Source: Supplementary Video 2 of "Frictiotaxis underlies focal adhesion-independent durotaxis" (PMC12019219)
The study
The authors build microchannels with agarose walls on a glass coverslip, where agarose concentration sets wall stiffness, and ask how confined cells that lack focal adhesions respond to the mechanical properties of their surroundings.

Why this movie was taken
It is part of the basic test of the channel system, before any stiffness gradient is used. The cells are a non-adherent subline of Walker 256 carcinosarcoma (rat), in channels 10 µm wide made of 1% agarose. In this system the glass is coated with PLL-g-PEG to lower friction; the coating is not restated for this movie. Channel size was chosen to match the diameter of polarised cells. Single panel, greyscale, apparently transmitted light with no fluorescent marker; no drug is mentioned. The channels run horizontally, many in parallel. Movie length 481 min in 481 frames, so about 1 min per frame; no clock is printed. Scale bar 100 µm.

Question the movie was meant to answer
How do Walker cells behave in these channels over time, in shape, cell edge, position, speed and direction?

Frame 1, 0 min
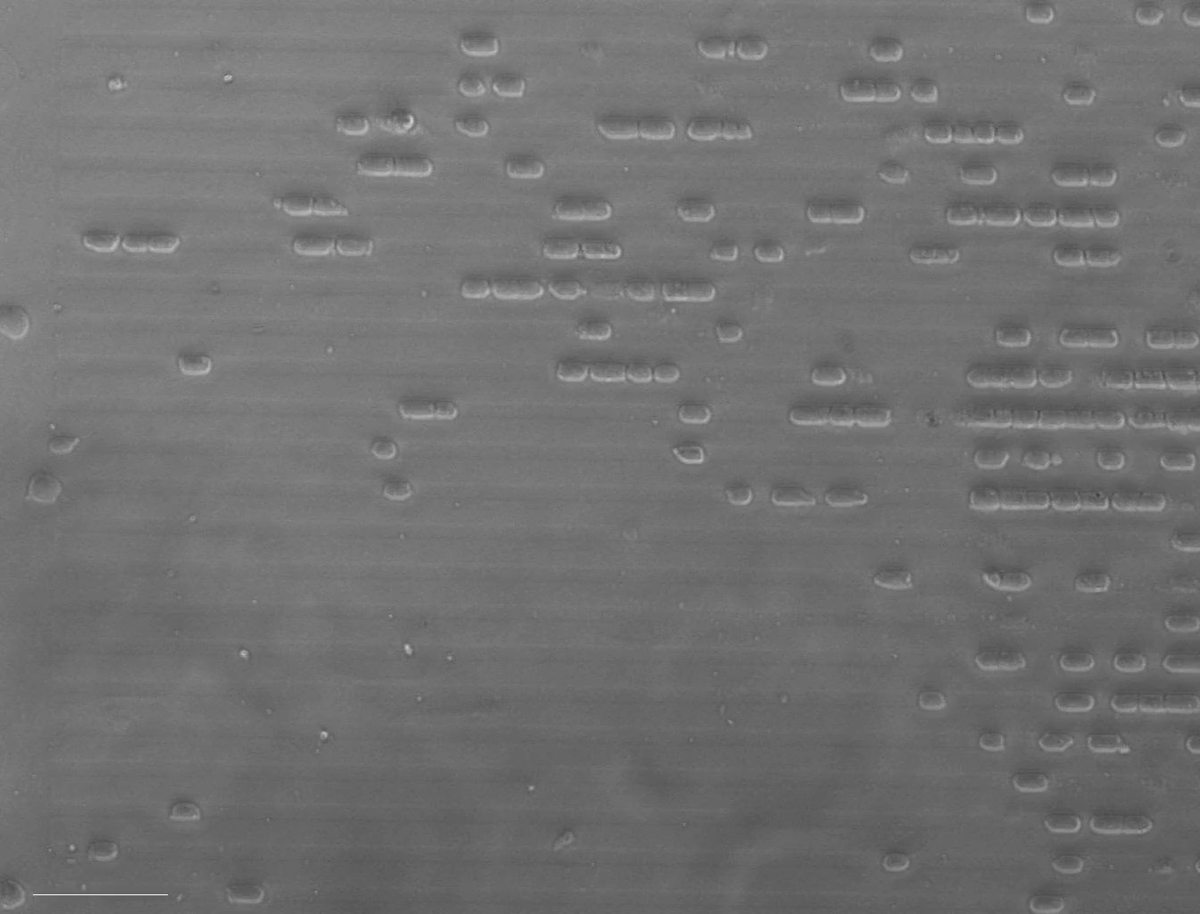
These are Walker 256 carcinosarcoma cells, each confined between agarose walls in a channel about as wide as a polarised cell. In this non-adherent subline, earlier work shows movement without focal adhesions: myosin II contracts the cortical actin, pressure pushes out a bleb-type front, and cortex flowing rearward transmits force through weak, nonspecific friction with the walls. A PLL-g-PEG coating, if used here, would lower that friction further. With wall stiffness uniform at 1% agarose, the movie tests whether confinement alone lets cells polarise, move and keep their direction.

At the start, most cells are already moulded by the channel into short capsules, roughly 25–30 µm long, with smooth, rounded ends. That shape fits a tensed cortex pressed against the walls rather than spread, adherent lamellae. Many cells sit singly, while others form end-to-end trains whose boundaries remain visible, so neighbours could block or push one another. A few have uneven outlines or a small rounded bulge at one end, possibly blebs, and some granular remnants are probably dying cells or debris. A few rounder, broader cells at the far left edge may lie outside the channels. Most cells show no obvious front or rear, and one frame cannot reveal which are moving.

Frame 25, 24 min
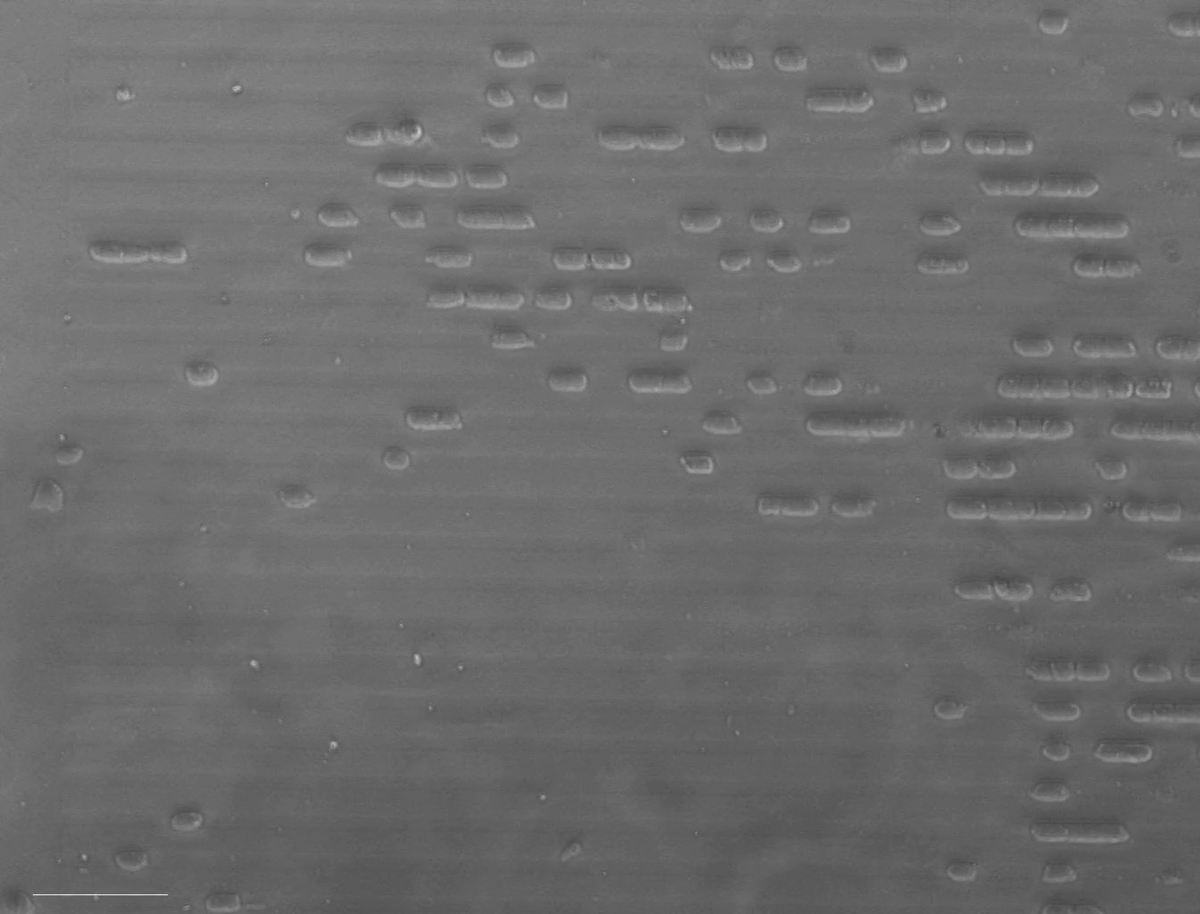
Many of the confined cells are now migrating, and uniform confinement is enough for this: no stiffness gradient sets their direction. Against debris fixed in the channels, the fastest travel about 60–80 µm in 24 min, roughly 3 µm/min. One lone cell in the left half covers about three body lengths leftward without reversing, while cells in other channels go right, and some in the same channel move toward each other. Flow along the channels would not produce such opposing paths, so each cell has probably polarised its own actomyosin cortex.

Others, including a lone cell and a pair near the left end, hardly move, so confinement does not keep every cell motile. Contacts are temporary. A train of four comes apart, a pair splits when only its right-hand cell leaves, and separate cells meet to form new trains, so end-to-end adhesion is probably weak. Moving cells stay compact capsules, some with uneven or tapered ends; blebs and cortical flow cannot be resolved here.

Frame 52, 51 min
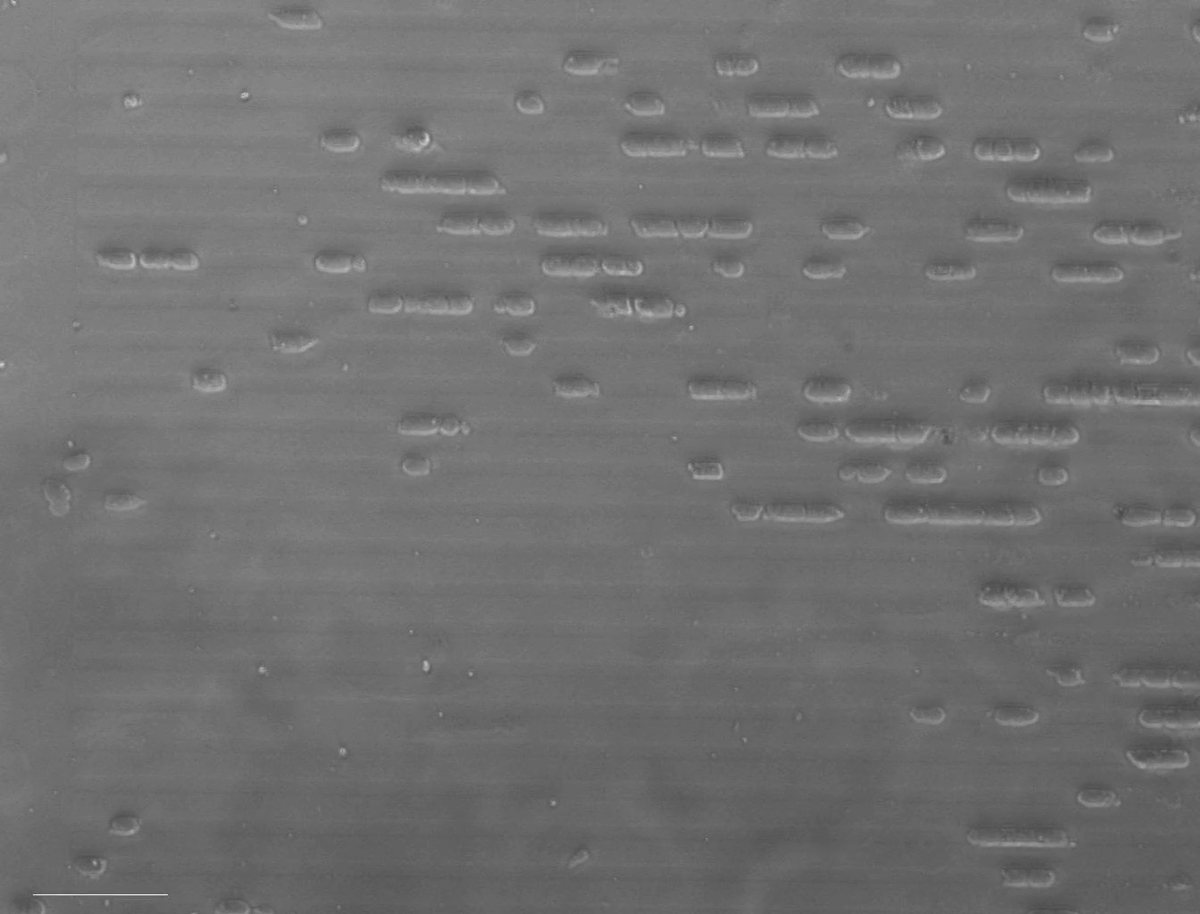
Several cells now show sustained polarity, each keeping one direction for most of this interval and outpacing the earlier 3 µm/min. In the left half, two cells sharing a channel both run left at roughly 4–6 µm/min; a third runs left in a lower channel. A cell entering along the top goes right at about 7 µm/min, so direction still appears cell-intrinsic. The fastest now have a rounded leading end and a tapered rear, as expected if cortical contraction gathers at the back, though cortical flow is not visible.

Contact can interrupt this. In the right half, two neighbours close on each other, merge into one short capsule and stop, probably because they block each other. Elsewhere a cell leaves a pair, travels right to join a train of about five, then turns back and rejoins the pair, so polarity can reverse and contact stays weak. That train itself shifts left about 50 µm without breaking up. Some isolated cells remain parked, so immobility does not require a neighbour.

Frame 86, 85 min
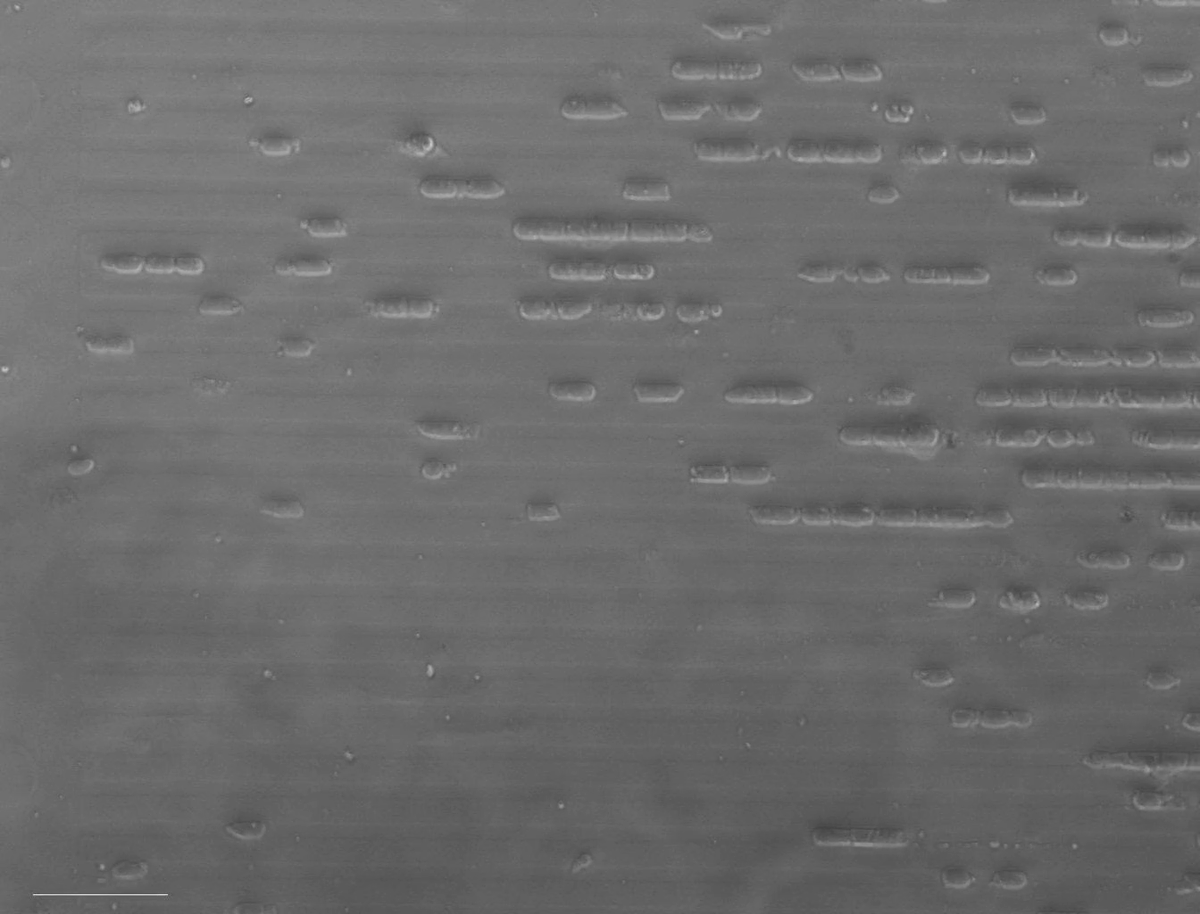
Stable polarity now carries one cell along the top for about 320 µm in 34 min, near 9.5 µm/min, with hardly any change in speed and no reversal. Such steadiness fits self-sustaining rearward cortical flow; in zebrafish stable-bleb cells, feedback between flow and rear contractility maintains polarity (PMC4328143).

Polarity can also flip. Two cells reach the left limit of their channels and then run back right at about 5–6 µm/min. A third stalls there from about 78 min, and by 84 min a rounded lobe swells from its former rear as it starts back, so the old tail becomes the new front. Perhaps these cells lose two-sided wall contact, or meet a barrier. One reverses beside a rounded cell, so contact may contribute.

A separating pair goes opposite ways until each meets other cells and stops, supporting contact as a brake. Yet a low train moves left together by about 115 µm, so trains are not necessarily jammed. In the right half, a crowded train bulges sideways past its wall, probably squeezing under the agarose or deforming it. One parked cell near the left fades to a granular remnant at about 58 min, probably by lysis.

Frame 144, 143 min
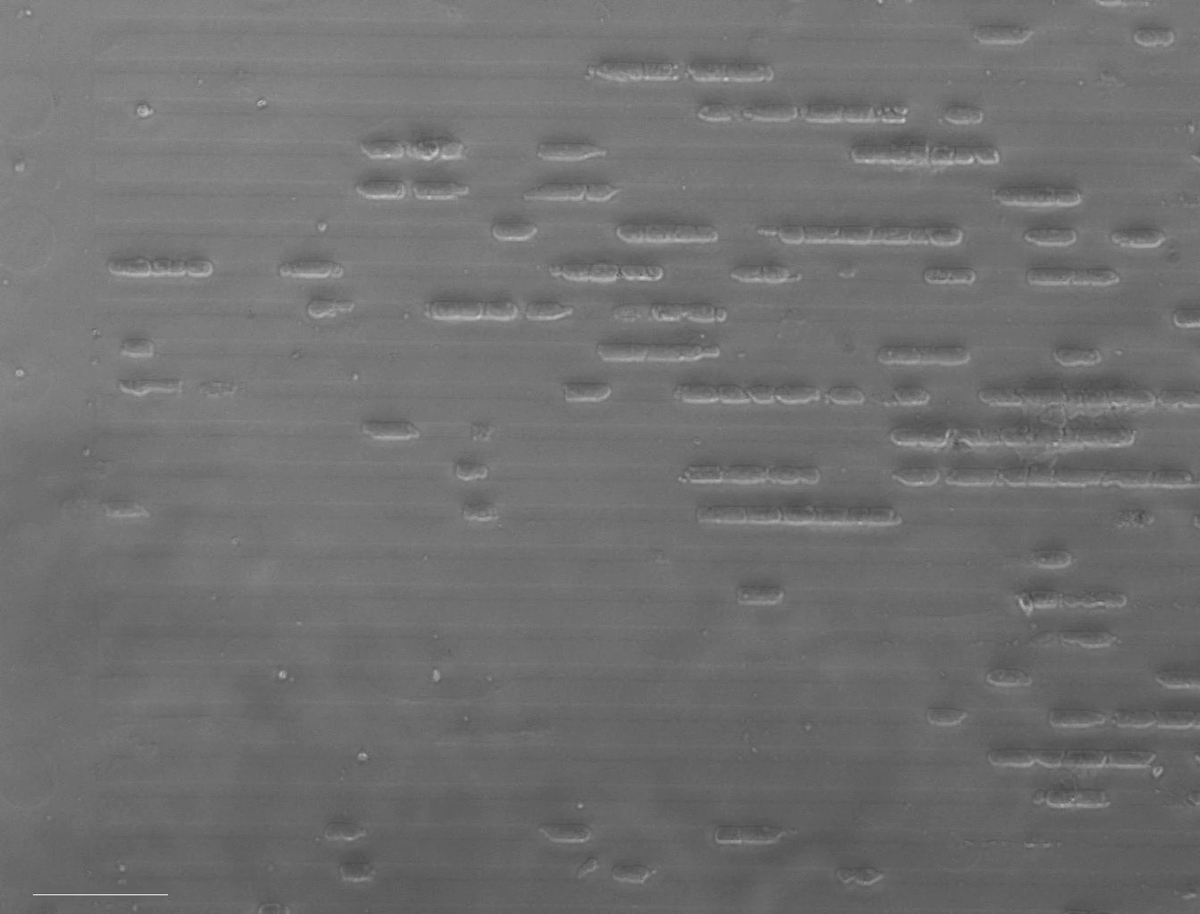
Polarity is now reversing with and without contact. The topmost runner meets a cell at the right by 112 min; both are compressed, and it leaves leftward from about 130 min at nearly 8 µm/min. In the left half, two cells run toward each other at about 4–6 µm/min and stall nearly 30 µm apart. Thin processes bridge the gap at 102 min; one cell then retreats left for about 200 µm and the other drifts back only 25 µm, so even slight contact may repolarise a cell. Near the bottom, a lone cell turns back with no neighbour. It withdraws its tail, a rounded lobe swells at the former rear, and the body passes through a constriction within about 4 min, as if pressure had found a new weak pole.

Walls are not absolute barriers. The crowded train's bulge fans across its wall, forms a cap in the channel below at 123 min and a separate capsule there by 127 min, while the train shortens from about 60 to 45 µm. One cell has probably squeezed under the agarose; irregular material later bridges neighbouring trains. At the left end, a pair slides out and rounds up by 118–125 min. One cell then enters the next channel down and the other re-enters its own, so reversals there probably reflect lost confinement rather than a solid barrier.

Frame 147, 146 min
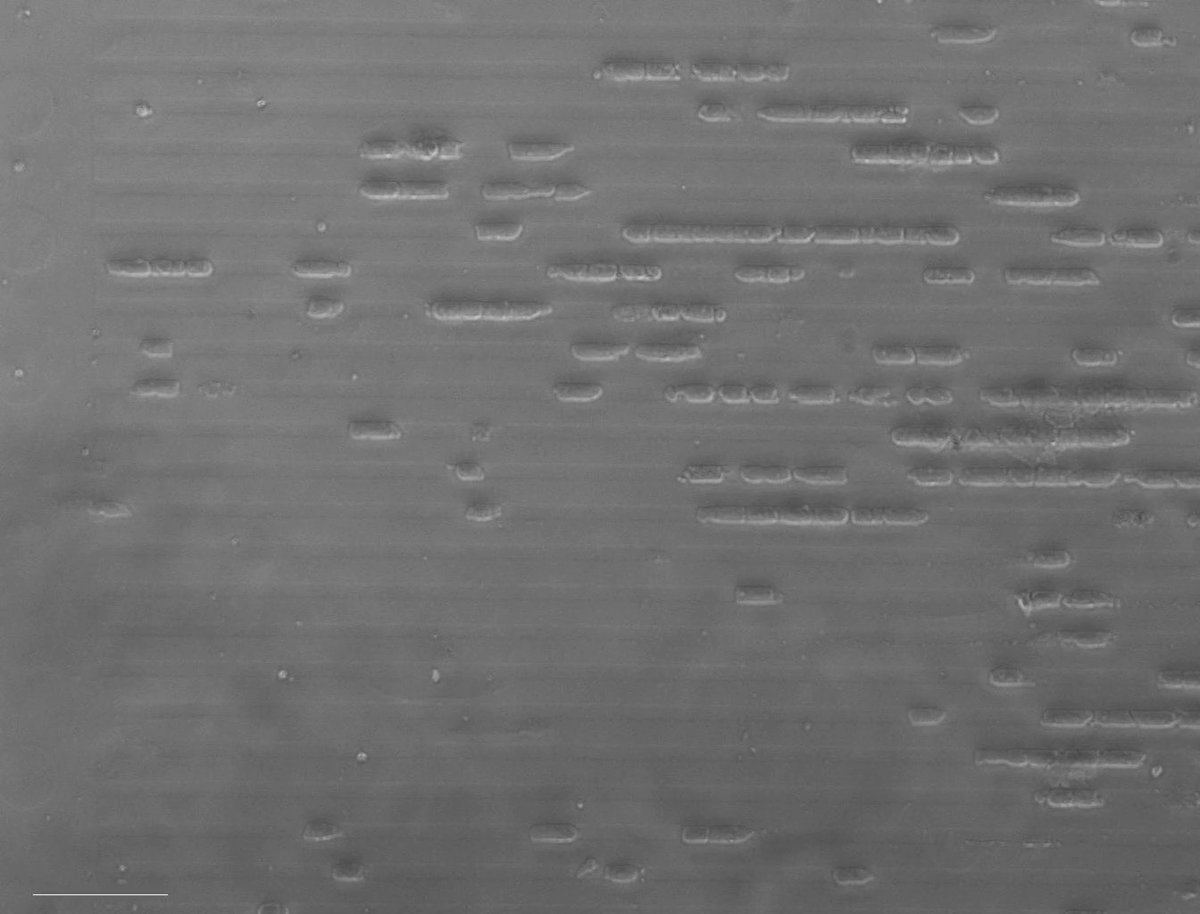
Cells are exchanging neighbours within one to three minutes, so end-to-end contact here is too short-lived for strong junctions. In the upper middle, the facing ends of a short and a longer train both extend and close a gap of about 30 µm by 145 min. A few channels lower, a train splits as its leading cell pulls left at about 6 µm/min. Below that, another row loosens into separate cells, its ends spreading in opposite directions; active migration away from neighbours is probable, though elastic relaxation of packed cells could contribute.

Short-term speeds reach those of the earlier fastest cell: one along the top, the same runner after its collision, goes left at about 10 µm/min. Several leftward runners keep a blunt front and tapered rear, and one pair lengthens by roughly 10 µm as its front outpaces its back, suggesting that protrusion and rear retraction are not always matched. Joining cells lose their tapered tails as the rear catches up, probably through cortical contraction. The train near the left end hardly moves, so motility remains uneven.

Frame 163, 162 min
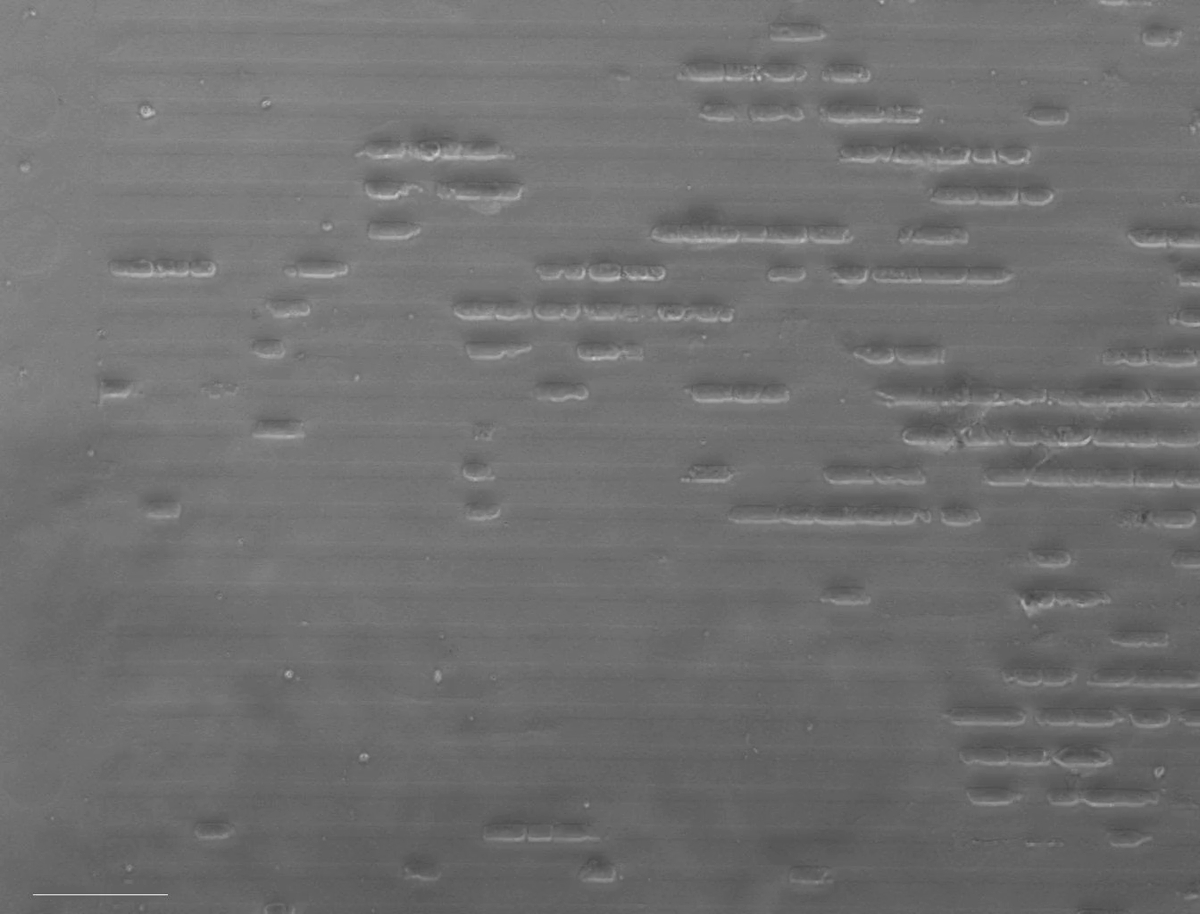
Motile cells are now compressing some of their trains. The longest train, in the upper middle, loses a pair from its right end by 149 min. The remaining cells then draw in from both ends, shortening from about 190 to 145 µm while a bulge appears beside the left half. End cells polarised inward could squeeze the interior in this way, although shared cortical contraction is also possible. In the crowded right-hand trains, strands now span the walls, probably cell bodies stretched under the agarose.

Unequal speed also assembles trains. Near the bottom, a pair runs left at about 7 µm/min and catches a cell moving the same way at 2–3 µm/min. Elsewhere two cells touch, then part as the leading one continues left, so contact need not erase polarity. Trains can still travel: the topmost shifts right by about 60 µm, loosening on the way.

Lone cells hold either direction at 4–5 µm/min. At the left end, one stalls with a broadened front and another heads back into its channel, consistent with confinement being lost there.

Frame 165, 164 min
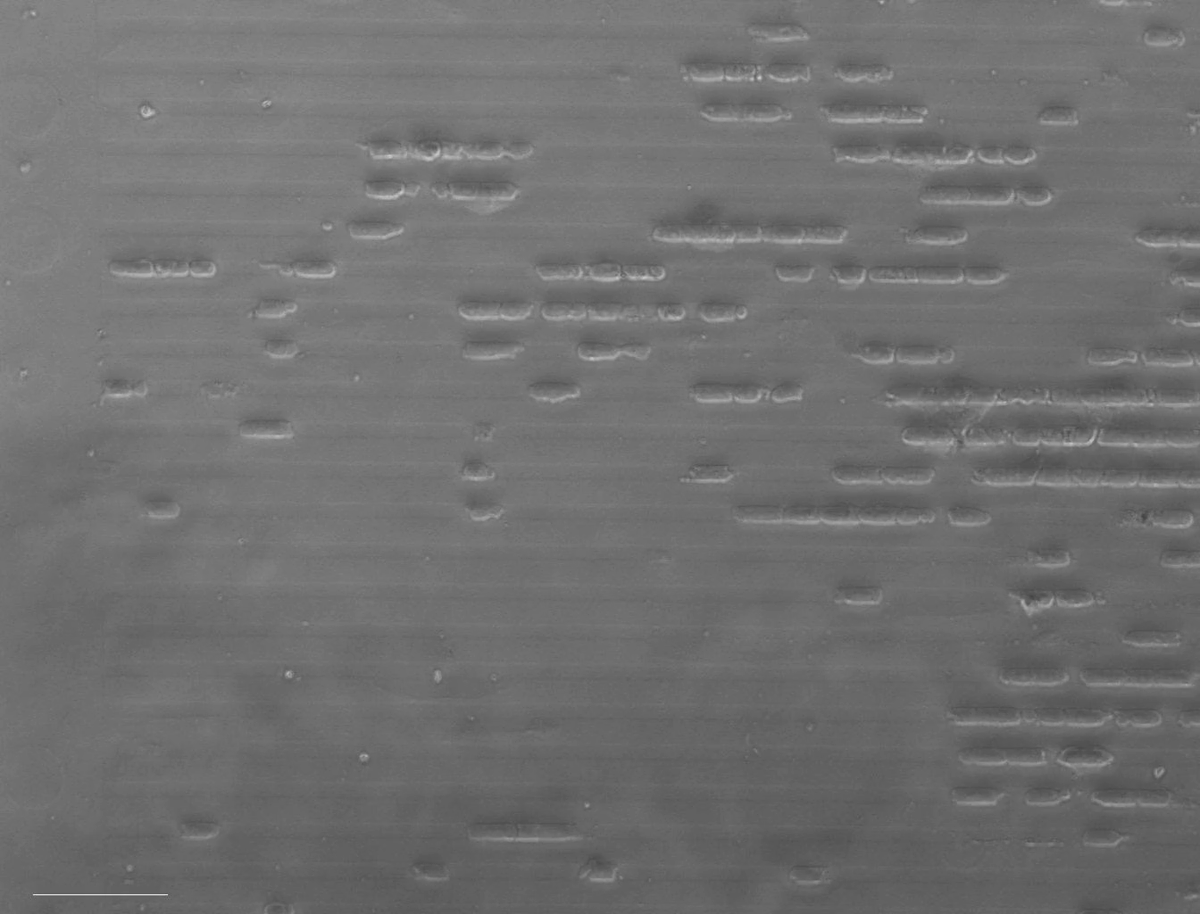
The cells are advancing in visible steps, and not every front is blunt. At the lower right, the left end of a short train carries an irregular tip about 10 µm long at 162 min, and a rounded body end occupies that space a minute later. Cytoplasm probably fills it under cortical pressure, but whether it began as a bleb or an actin-rich protrusion cannot be told here. In the upper left, a long-parked cell sends a thin process left at about 9–10 µm/min while its body and rear follow more slowly, stretching it by roughly 10 µm.

End contacts continue to break. In the lower right, a trio splits as its left cell pulls away at about 8 µm/min and the pair behind shifts right. The trailing end is drawn thin at 163 min, then largely retracts, suggesting brief, weak attachment. Two upper trains shed their right-hand cells, while other gaps close. Lone cells still run both ways at 4–8 µm/min.

